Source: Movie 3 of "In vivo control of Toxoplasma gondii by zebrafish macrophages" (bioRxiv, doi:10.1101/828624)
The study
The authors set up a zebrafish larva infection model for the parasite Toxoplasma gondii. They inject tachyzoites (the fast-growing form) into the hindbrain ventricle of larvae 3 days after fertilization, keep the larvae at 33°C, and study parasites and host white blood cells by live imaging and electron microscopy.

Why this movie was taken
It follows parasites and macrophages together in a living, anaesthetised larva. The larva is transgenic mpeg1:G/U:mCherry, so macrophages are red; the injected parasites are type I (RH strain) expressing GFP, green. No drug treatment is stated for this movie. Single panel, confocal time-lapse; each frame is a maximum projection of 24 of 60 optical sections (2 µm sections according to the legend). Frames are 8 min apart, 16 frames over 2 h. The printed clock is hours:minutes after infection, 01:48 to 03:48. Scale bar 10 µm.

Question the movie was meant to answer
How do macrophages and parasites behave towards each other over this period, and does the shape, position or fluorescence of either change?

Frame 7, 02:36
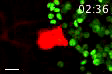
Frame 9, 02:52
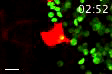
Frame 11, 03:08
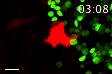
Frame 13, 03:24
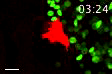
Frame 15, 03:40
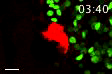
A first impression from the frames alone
Contacted dim tachyzoites disappear while contacted bright ones are released. Frames: dim tachyzoites under or beside macrophage extensions are missing at 02:52, 03:16 and after 03:32, two of them alongside new mixed signal inside the cell. The rounded bright parasite and the nearest cluster member survive repeated contact, the former including apparent partial wrapping at 03:08. Inference: the macrophage may discriminate by exposed damage signals, or intact parasites may resist wrapping, so it would clear dying parasites and spare viable ones. The confound is serious: dim parasites also fade alone, and only one macrophage is followed.

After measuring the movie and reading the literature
Macrophage selectivity for faint parasites not shown
In a living zebrafish larva, one macrophage contacted three faint parasites that then disappeared and two bright ones that stayed, but five objects, no marker of parasite health and bright parasites vanishing elsewhere mean the movie cannot show that it chose the damaged ones.

Did one macrophage pick out the faint, perhaps dying, Toxoplasma and leave the bright ones? The tests needed first: uptake per contact over many macrophages, a marker of parasite health, and depth-resolved contact. None can be run on this projection of one macrophage. What can be counted is 3 of 3 faint contacted parasites lost and 0 of 2 bright ones lost in the cited frames (p = 0.10, chosen by eye). An automatic count, which misses two merged events, gives 1 of 8 faint or middling and 0 of 18 bright. Selectivity is therefore not shown.

The individual events are largely real. At 02:52 a faint parasite is missing where a red extension lay, and green bodies appear inside the cell; the same happens more weakly at 03:16. The third faint parasite disappears by 03:32 without clear internal signal, after surviving an earlier overlap. A bright rounded parasite is overlapped at 02:44, 03:00 and 03:08 and is still outside at 03:48. Contact, rejection and engulfment are inferred from overlap in a projection. The 02:52 spot could also be an earlier internal parasite returning to view.

Faintness is a poor sign of damage. Untouched faint parasites fade too, bright ones are clipped, and the 02:52 internal spot peaks at 233 against about 146 in its presumed faint source.

One piece of evidence first looked stronger against the idea than it is. Three bright or fairly bright front parasites disappear between 02:04 and 02:12 as the macrophage approaches, before its first internal spot. But no contact is sampled, another bright parasite far away disappears in the same interval, and two bright ones appear. They may have been eaten, glided off or changed depth. They are ambiguous.

The source paper reports engulfment and GFP loss from this movie. Figures S3 and S4 show both degraded and intact, replicating parasites inside macrophages, and Figure 1 shows parasites inside other, unlabelled cells, one possible reason why the rounded one stayed. At 03:08 the arrowhead in Fig. 4A marks a position that already held faint green outside the cell in earlier frames, so the arrows probably join different parasites.

The nearest work is the journal version of the study; mouse-cell work already shows that disabled parasites are handled by phagocytosis. What is left is one incomplete capture, n = 1, cause untested.

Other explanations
(a) Preference for damaged or dying parasites (about 10%). For: 3/3 against 0/2. Against: p = 0.10, events picked by eye, no viability marker, untouched dim parasites fade.
(b) Bleaching, scattering or z drift as main cause of the apparent dim losses (about 15%). For: steady fading; loss (3) has no in-cell signal. Against: (1) and (2) are abrupt and coincide with new in-cell green.
(c) Something specific to the rounded bright object: inside an unlabelled host cell, adherent, or overlapped only in depth (about 10% as the main explanation of the whole pattern; compatible with the lead). For: round, stationary, constant green. Fig. 1D shows that parasites do lie inside unlabelled host cells by 6 hpi. Against: no host membrane label or z data, so untested.
(d) Display masking of dim green under saturated red: unlikely for values of 40-55, which are still read under red 254-255; possible below about 20, so relevant to loss (3).

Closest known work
NEAREST: PMC7390642 (opened in passages), journal version of the same study. Same: this sequence, engulfment, GFP loss. What is left as new: one rounded bright parasite overlapped in 3 frames and not kept, n = 1.
PMC3983043 (opened): heat-killed Toxoplasma colocalize with LAMP-1 and invasion-blocked parasites lose the pH-sensitive dye, while live invading parasites avoid this. Differs: entry route and fate in mouse cells, not choice per contact in vivo.
PMC3226563 (opened): phosphatidylserine-negative tachyzoites enter macrophages by phagocytosis, positive ones by invasion. Differs: in vitro; it gives no support to an annexin-positive 'eat me' rule.
PMC5717010 (opened in passages): zebrafish review, including viable and non-viable Mucor spores in the hindbrain. Differs: fungus, no mixed-choice test.
Nine of ten searches were used; none returned a Toxoplasma study scoring engulfment versus release per contact by brightness.

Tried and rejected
Automatic linking as proof either way: merged objects hide (1) and (2), and in-cell spots enter the contact class. Tracks of (76,48), (70,32) and late (77,32) jumped to neighbours and were not used. The three early bright losses as proof of bright uptake: weakened after finding a distant loss and two new bright peaks in the same interval. The second macrophage at the top edge as an extra case: it overlaps bright parasites, but drift of about 4.5 px and the image edge crop it, so it was not counted. Matching green mass outside and inside: unreliable in the crowd.

